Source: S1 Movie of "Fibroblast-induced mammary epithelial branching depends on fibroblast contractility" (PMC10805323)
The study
The authors grow primary mouse mammary organoids (epithelial fragments with inner luminal and outer myoepithelial cells) in 3D Matrigel, with or without primary mammary fibroblasts, and use time-lapse imaging to study how fibroblasts affect the shape of the epithelium.

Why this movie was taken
It is part of the first, basic comparison of culture conditions. Three bright-field time-lapses are shown side by side, with no fluorescent markers. Left ("basal M"): organoid in basal medium without growth factor. Middle ("FGF2"): organoid in basal medium with added fibroblast growth factor 2 (2.5 nM in the methods). Right ("basal + fibro"): organoid embedded together with mammary fibroblasts in basal medium, no added growth factor. Cells are from female mice 6 to 8 weeks old (ICR unless otherwise specified). Images were taken every 60 min with manual refocusing every day, so focus may jump. The printed clock runs from 0 to 95 hours over 96 frames (the caption says 5 days). Scale bar 100 µm.

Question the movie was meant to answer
How do the size, outline and internal appearance of the organoid change over time in each condition, and do the conditions differ?

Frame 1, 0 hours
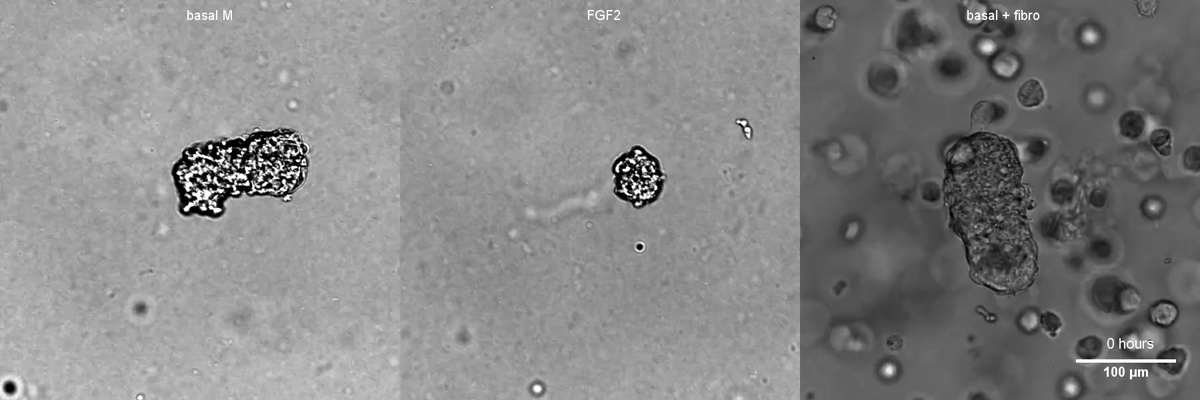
Each organoid is a piece of mammary duct freed from its gland, with luminal cells inside and contractile, matrix-contacting myoepithelial cells outside. In the gland, stromal fibroblasts surround this bilayer and supply growth factors, matrix and mechanical forces. FGF signalling through epithelial receptors is known to drive proliferation and branching in culture. The experiment asks what the epithelium does in Matrigel alone, with FGF2 as the only added growth signal, or with living fibroblasts and no added factor.

At 0 hours all three fragments are compact and unbranched, with no clear lumen. The bumpy outlines of the basal and FGF2 fragments probably reflect cells at the cut surface that have not yet resealed into a smooth epithelium. The basal fragment is a two-lobed piece about 130 µm long, the FGF2 one a cluster of only 50–60 µm, and the co-cultured one a rod of about 160 µm, perhaps keeping the shape of its duct. Each must therefore be judged against its own start. The many separate round cells around the co-cultured fragment, at various depths, are presumably the fibroblasts: they have not yet spread or extended processes into the matrix, and only a few lie close to the epithelium. Bright field cannot distinguish luminal from myoepithelial cells here.

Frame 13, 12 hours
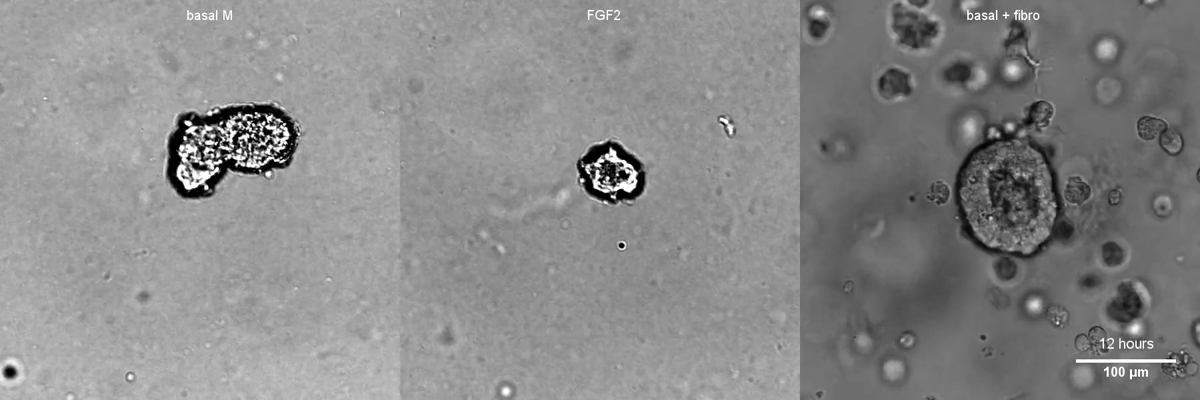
The co-cultured epithelium is pulling itself from a duct-like rod into a ball. It shortens from about 160 to 120 µm, mostly in the first 6 hours, and widens from about 80 to 100 µm behind a smoother edge. If it is roughly round in cross-section, its volume has barely changed, so cell rearrangement explains this better than growth; tilting in the gel could contribute. Cell–cell adhesion and cortical actomyosin tension probably drive it by minimising exposed surface. A darker centre appears by 10–12 hours, perhaps the beginning of a lumen, though packed or dying cells could look similar.

The basal organoid keeps its two lobes and length; the larger lobe smooths while the smaller bends to one side. The FGF2 organoid remains compact and unbranched, and its slightly larger outline is uncertain because focus thickens the edge.

Most fibroblasts remain round, but one near the upper pole has extended a process. Few touch the epithelium, so the rounding cannot be credited to contact with them.

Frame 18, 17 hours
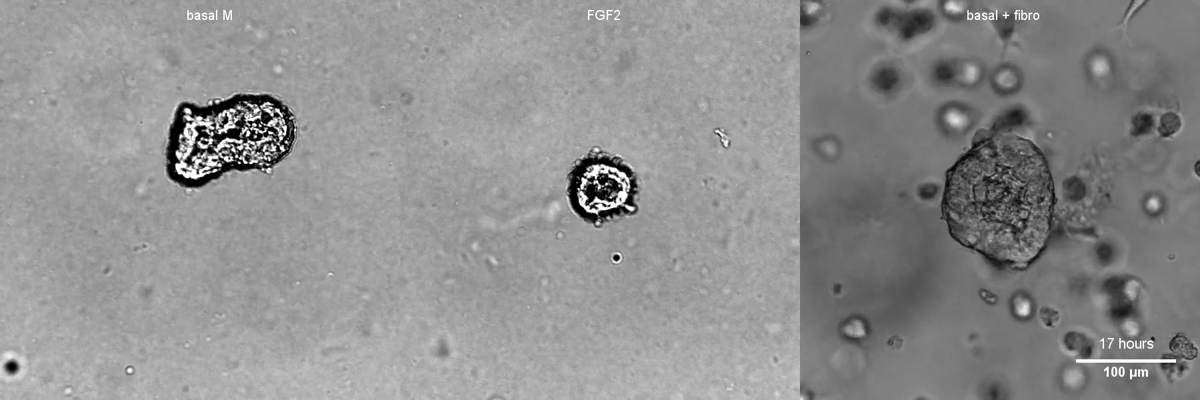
The basal organoid is beginning to merge its two lobes. The notch between them becomes shallower while total length stays near 130 µm, consistent with cells rearranging across the waist rather than adding tissue. From about 15 to 17 hours a dark seam runs along its interior; it could be an opening lumen, a cleft between the old lobes or contrast from packed cells.

The FGF2 organoid has rounded up, with small beads around its rim that are probably loosely attached or extruded cells, or blebs. There are no buds, so FGF2 has not yet produced visible branching.

The co-cultured epithelium holds a compact, slightly angular shape. Its outline is larger than at 12 hours, but the jump coincides with refocusing and then levels off, so it is not evidence of growth. The dark centre faded with the same refocusing, yet a rough central patch is visible again by 16–17 hours. The middle therefore does differ from the rim, which keeps an early lumen or a core of loosening cells possible without deciding between them.

Some fibroblasts are now testing the matrix: one remains spindle-shaped at the field's edge, while another elongates by 14 hours then shortens again.

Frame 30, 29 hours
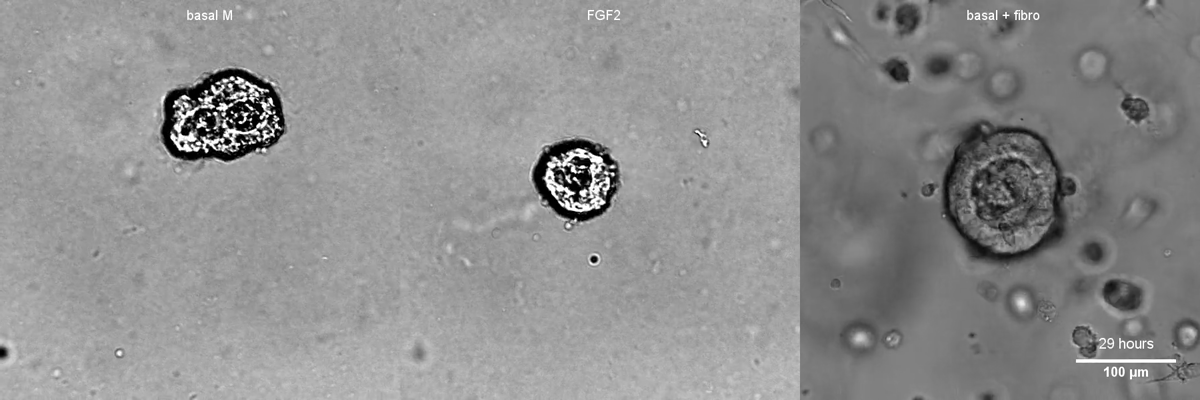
The co-cultured epithelium is sorting into an outer wall and a distinct core. From about 21 hours a ring separates a fairly even rim from a rough centre, and by 29 hours the boundary is clear. This persists, so it revives the early lumen reading: luminal cells are probably polarising around a cavity still filled with cells or debris, though a solid core remains possible. The outline rounds further without clear enlargement, arguing for reorganisation over growth. More fibroblasts extend processes, and one round cell now appears against the epithelium's flank, but true contact cannot be confirmed in one focal plane.

The basal organoid becomes slightly shorter, and two rounded dark centres appear, perhaps separate lumens in its incompletely merged lobes.

The FGF2 organoid widens from about 70 to 80–85 µm. It remains larger when its edge sharpens at 27 hours, so modest FGF2-supported growth is plausible. It deforms into a wedge around 25 hours, then rounds again: a transient contraction or rotation, not a bud.

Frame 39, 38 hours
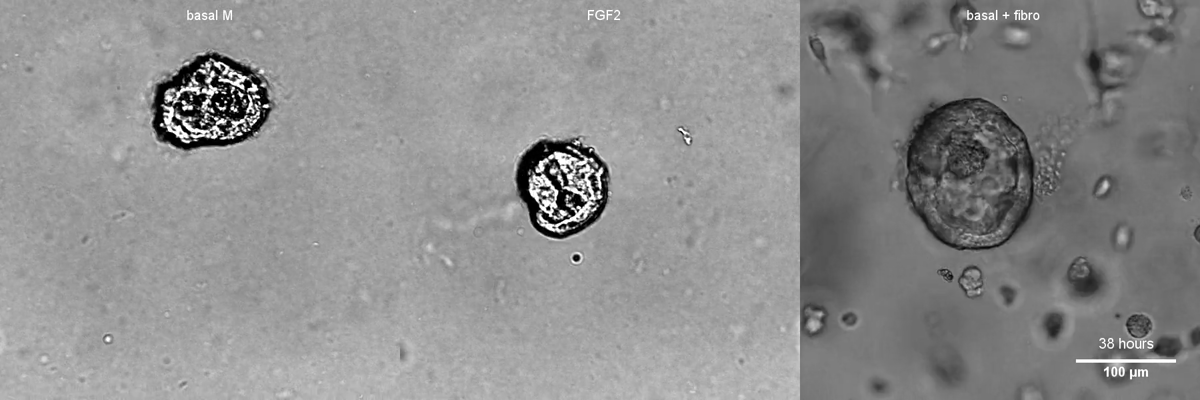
The co-cultured epithelium now looks like a cyst: a continuous wall encloses a paler cavity, strengthening the lumen reading over a solid core. Luminal cells probably secrete fluid into the space, while the rough core gathers between 34 and 38 hours into a compact, granular clump, likely shed or dying cells. The epithelium measures about 125 by 150 µm, against 117 by 130 µm before, but most of this gain appears abruptly between 30 and 32 hours with refocusing, so true expansion is unproven. Granular material lies along one flank and thin processes reach the other; these could be fibroblasts or cell remnants, so contact remains uncertain.

The FGF2 organoid enlarges from about 80–85 to 92–98 µm, supporting modest growth. Its dark interior becomes elongated, then forked, perhaps an irregular lumen, and one side indents by 38 hours without a bud.

The basal organoid absorbs its smaller lobe into one rounded body, about 117 µm long, consistent with continued rearrangement rather than growth.

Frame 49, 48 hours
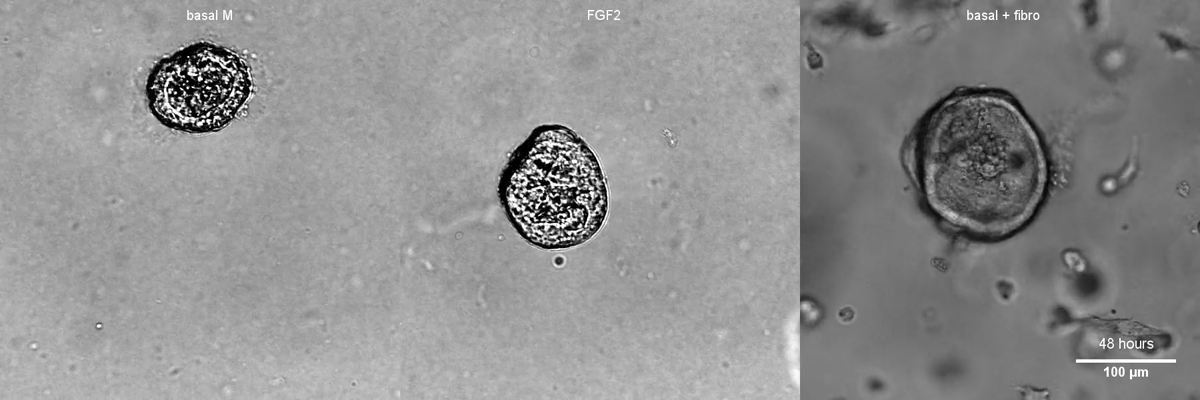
The FGF2 organoid is now clearly growing, from about 92 by 98 to 108 by 125 µm. It enlarges both before and after the refocus at 43–45 hours, so a focus change alone cannot explain it. FGF receptor signalling probably drives division here, although no division is resolved. The indentation at 38 hours fills in and the body becomes egg-shaped without a bud. Its forked interior, like the basal organoid's paired dark centres, does not survive refocusing, weakening those lumen readings.

The basal organoid becomes a compact ball of about 104 by 89 µm, consistent with continued compaction without growth.

The co-cultured epithelium acquires what look like its first attached fibroblasts. A round cell just below the lower pole sends a process to the wall by 41–43 hours, then sinks against it and flattens over the surface by 46–47 hours. A flat, crescent-shaped body lies along one flank from about 40 hours, and another thin one covers the upper shoulder. Such spreading is what a cell gripping the basement membrane would do, though one focal plane cannot prove adhesion. The cyst itself gains a sharp, continuous wall at nearly constant size and shows no dent there, so contact alone does not fold it. Its granular clump shifts and loosens, as expected of debris in a fluid-filled lumen. A more distant fibroblast spreads broadly from about 43 hours.

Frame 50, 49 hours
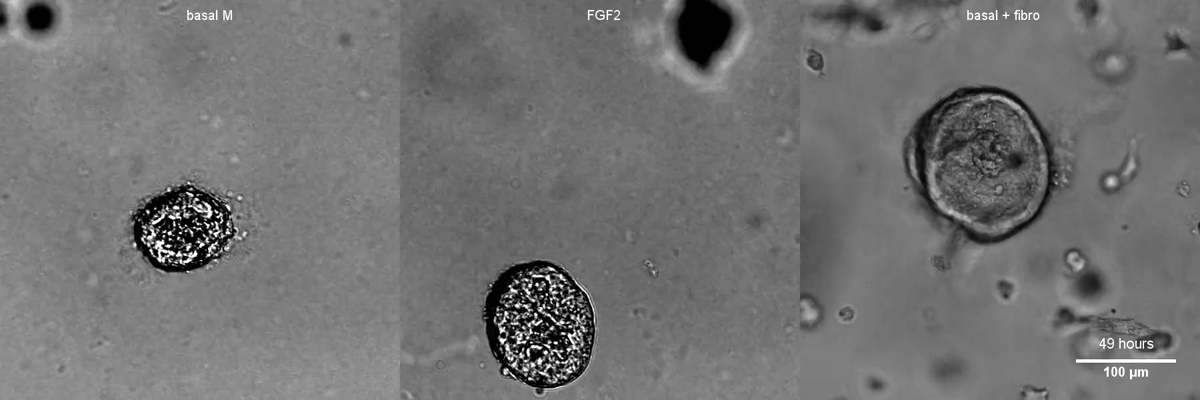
Neither the basal nor the FGF2 organoid has migrated. Both shift by nearly the same distance and direction, and a debris fragment near the FGF2 organoid shifts with them, so the field was repositioned while the cells stayed put in the gel.

The FGF2 epithelium holds its size at about 110 by 127 µm, and its narrower end looks blunter. Tension across the cell layer may be evening out the egg shape, though a slight focus change could do the same. No bud has formed. The basal organoid remains a compact ball of about 100 by 88 µm, with loose granules around its rim that are probably shed cells or fragments.

The co-cultured cyst keeps its wall and size, while its luminal clump looks looser and its outline less distinct, consistent with mobile debris but also with a change in focal plane. At its lower pole, a dark, blurred stalk already faint at 48 hours now runs outward from the wall, past a small granular fragment that has sat there for hours. It is probably an elongated fibroblast lying slightly out of focus, perhaps the cell that spread on this pole earlier. The crescent-shaped body still lies along the flank, so the case for contact strengthens without being proven.

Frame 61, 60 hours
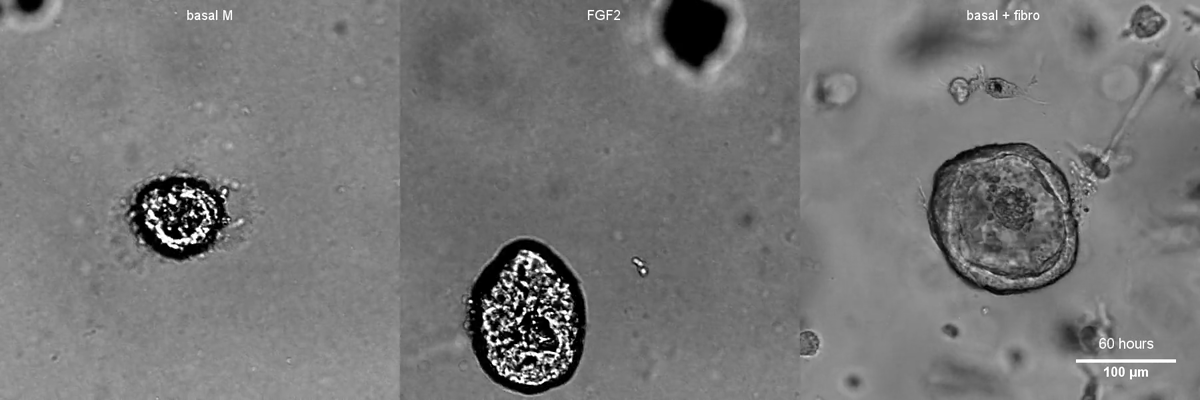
The FGF2 epithelium keeps growing and is now elongating, from about 110 by 127 to 118 by 155 µm. The gain accumulates over successive hours, although a thicker focus edge exaggerates it slightly. One end tapers, reversing the earlier blunting. Continued proliferation with uneven tension or matrix resistance could cause this, but no separate bud has formed.

The basal organoid remains a ball about 95 by 86 µm, so Matrigel alone still supports compaction without growth.

The co-cultured cyst keeps its length near 152 µm but widens from about 132 to 150 µm, which fits slow filling of the lumen or growth of the wall, although part could be focus. Repositioning and refocusing at 53–54 hours expose a thick wall around a distinct cavity, strengthening the lumen reading. The outline becomes more angular, perhaps through local wall contraction or pulling.

The stalk lengthens at 50–51 hours, blurs, then leaves view with refocusing, so its attachment is unresolved. On the opposite flank, several fibroblasts converge on one spot beside a patch of granular material. An elongated cell points a process along the cyst's shoulder from about 55 hours, and a round cell behind it travels roughly 40 µm, to within about 20–25 µm of the wall. A separate fibroblast, its body still farther out, reaches the same place with a long straight process. Their convergence suggests recruitment.

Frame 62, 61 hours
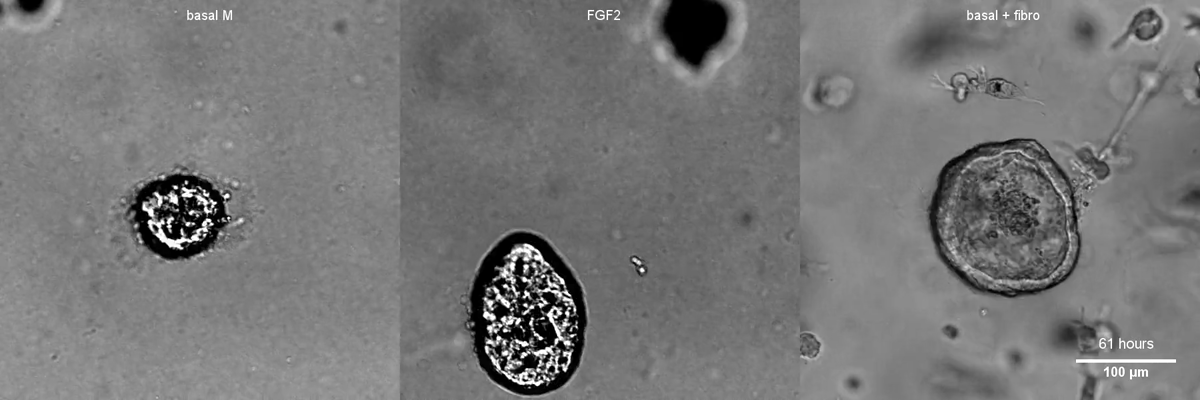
The FGF2 epithelium extends at its tapered end, lengthening from about 155 to 162 µm while its width stays near 117 µm. The small beads on its flank keep their positions as the tip advances by 7–8 µm, so this is local outward movement rather than drift in the gel. Cells probably push or rearrange into the narrow end as growth continues, but there is no neck or separate bud, and one hour of extension could still relax.

In the co-culture, the group of fibroblasts beside the cyst holds its place. The round cell at the tip of the long process does not move measurably, but a second dark body is now distinct next to it, on the side of the cyst's shoulder. The gap to the wall narrows slightly because the wall bulges toward the cells rather than because they advance. The facing wall becomes wavier without clear overall enlargement; local contraction or pulling could bend it, but a focus shift also alters the wall and loosens the clump's outline. Contact is still unproven. Another fibroblast farther out shows a short process.

The basal organoid remains an essentially unchanged ball.

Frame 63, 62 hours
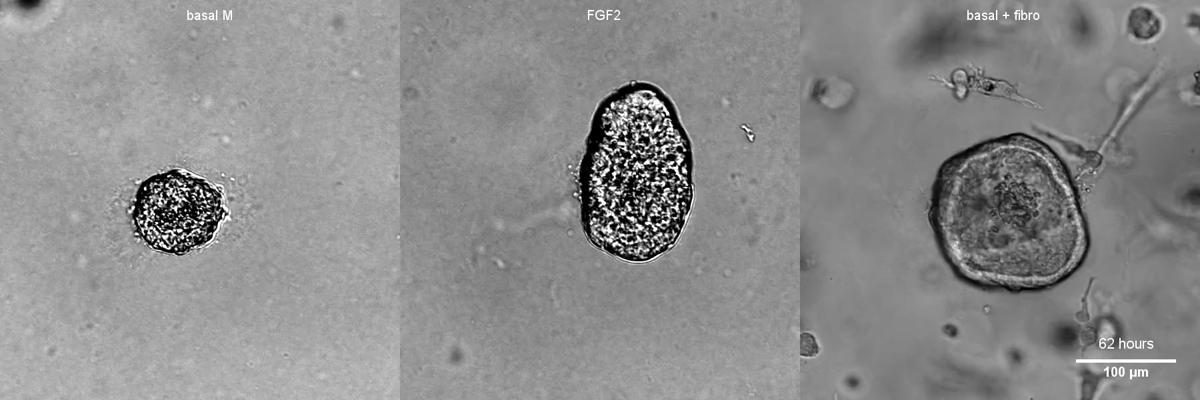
The FGF2 epithelium continues to elongate along one axis, but the hour's gain probably mixes real extension with a better view of the narrow end. Its length goes from about 162 to 180 µm while its width is near 111 µm. The field was repositioned, and the rounded end shifts exactly with the nearby debris, so the difference lies at the opposite end. That tip now looks blunt rather than tapered, and a shallow waist lies behind it, but refocusing at the same time could have revealed a tilted end. Proliferation and cell rearrangement could build such a lobe; a separate bud is still unproven. The dark interior patches in both epithelia without fibroblasts give way to fine, even granularity, so they were not reliable lumens.

The basal organoid stays about 94 by 86 µm.

In co-culture, the process that has pointed along the cyst's shoulder for hours comes into focus. It belongs to the elongated cell there, while the round cell moves about 10 µm closer and the long-process fibroblast starts to bring its body in from farther out. The cyst becomes more angular and slightly larger, about 160 by 157 µm, although its edge also darkens. Near the lower corner another spindle-shaped fibroblast points a process at the wall. Fibroblasts are thus approaching from two sides, but contact and pulling remain unproven.

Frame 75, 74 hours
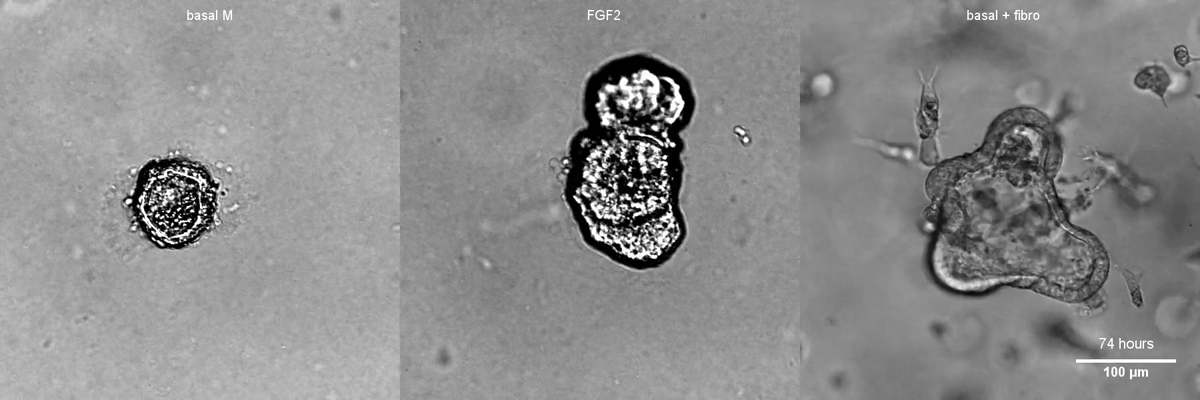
The co-cultured cyst swells and then branches. It widens to about 170 by 165 µm by 65 hours, partly exaggerated by a darker edge, while fibroblasts arrive. The long-process fibroblast slides its body down to the flank by 64 hours, round cells settle on the shoulder beside it, and a spindle-shaped one reaches the lower corner at 64–66 hours. The flank facing the first group straightens from about 64 hours, folds inward by 70 hours, and the cleft deepens until two broad buds stand either side. A fibroblast on the opposite shoulder touches the wall with a process by about 67 hours, before a notch is obvious there. Cells sitting at clefts favour fibroblasts physically indenting the wall, probably by actomyosin contraction, but secreted factors, lumen pressure or proliferation could also contribute. The spindle at the lower corner sits where a bud later bulges, so contact does not always mark a fold. The wall stays continuous and the lumen extends into the buds. Refocusing before 74 hours sharpens the lobes but did not create the folding.

The FGF2 epithelium lengthens from about 180 to 215 µm by 67 hours, then almost stops and changes shape instead: a corner bulge at 68–70 hours becomes a rounded end lobe behind a narrowing waist. No fibroblasts are needed for this.

The basal ball stays near 92 µm; an inner ring visible from about 67 hours may mark a wall around a lumen.

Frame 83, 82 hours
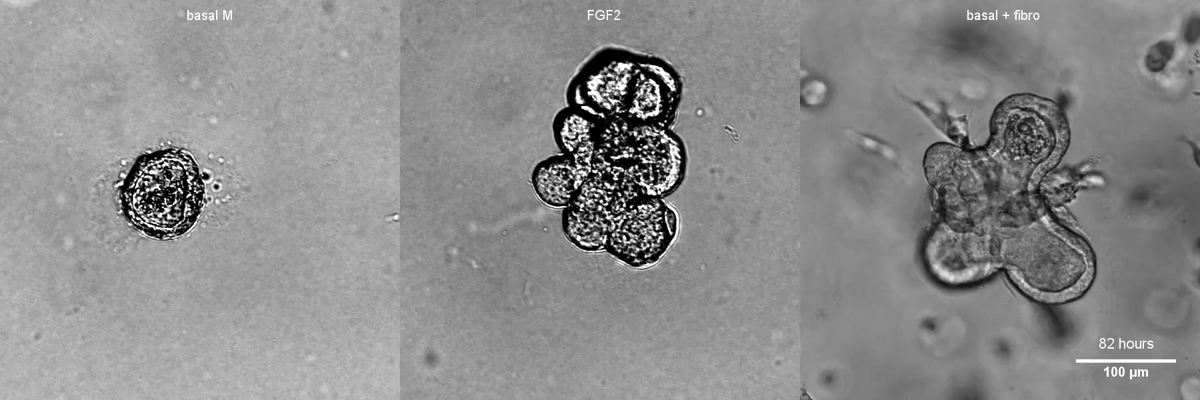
The co-cultured epithelium is dividing its cyst into four rounded buds by deepening clefts. The shoulder clefts narrow steadily, and a lower cleft opens from about 77 hours, while the overall span rises only from about 200 to 210 µm, so inward folding seems more important than outward extension. The upper fibroblast moves its body about 30 µm into its cleft by 82 hours, and several cells with processes cluster in the opposite one. A spindle-shaped fibroblast docks on the flank of the lower bud at 75–76 hours, flattens against it and comes to lie along the side leading up to that cleft. Thin strands, perhaps fibroblast processes, appear at the lower cleft by 81–82 hours, after it had opened. This strengthens the case for contractile fibroblasts holding or constricting folds, though they could also be settling into existing grooves. Walled cavities extend clearly into the upper and lower buds; the small shoulder bud looks granular.

The FGF2 epithelium is budding at several sites without fibroblasts. Its flanks become lobed from about 77 hours, before refocusing at 82 hours abruptly sharpens roughly six buds. Continued proliferation probably supports them, but their apparent one-hour emergence is optical.

The basal ball remains unbranched, about 82 by 92 µm. Its inner ring becomes fainter and off-centre with refocusing but is still there, so a wall around a cavity or looser core remains likely.

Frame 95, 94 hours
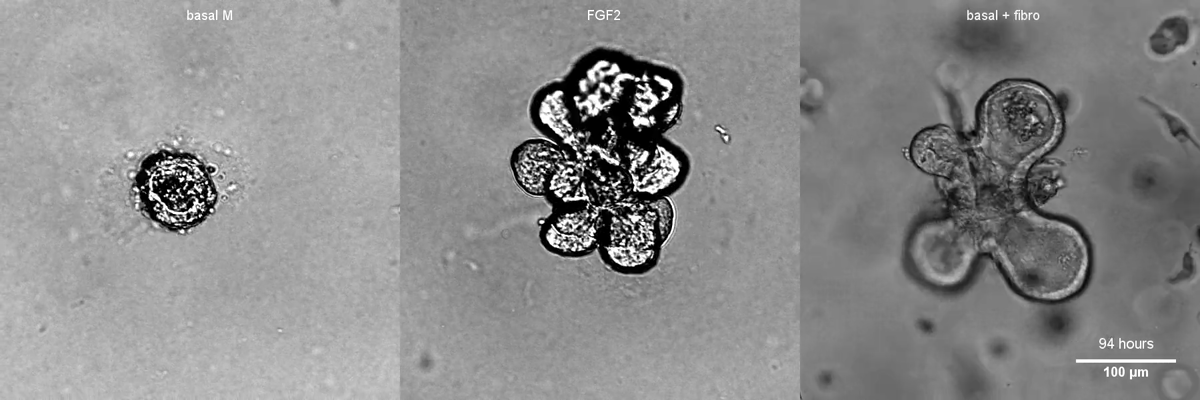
The FGF2 epithelium is turning surface lobes into separate buds while its main axis almost stops growing: width increases from about 154 to 182 µm, length only from about 223 to 230 µm. Flank buds push outward and the clefts between them deepen steadily; a further small bud becomes visible beside the end lobe by 88–90 hours. Continued FGF-driven proliferation with local folding probably explains this. The buds remain dense and granular, with no convincing lumen.

The co-cultured epithelium keeps its four buds, which round up on narrower necks; three surround clear cavities, while the small shoulder bud stays granular. The upper bud advances slightly, so modest extension now joins cleft deepening. Cells in one shoulder cleft lose their long outward processes and compact into a cluster against the epithelium, while the opposite cleft keeps one slender process. Thin strands lie along the wall of the lower cleft at 85–90 hours. This fits fibroblasts settling at, and perhaps constricting, the bud necks. Other spindle-shaped fibroblasts migrate into view from outside.

The basal organoid remains an unbranched ball. It holds its size to 88 hours with a clear inner ring, then its outline contracts to about 84 µm by 94 hours and the ring grows ragged. Part of this step coincides with a focus change, so real shrinkage, collapse of a small cavity or a different optical section are all possible.

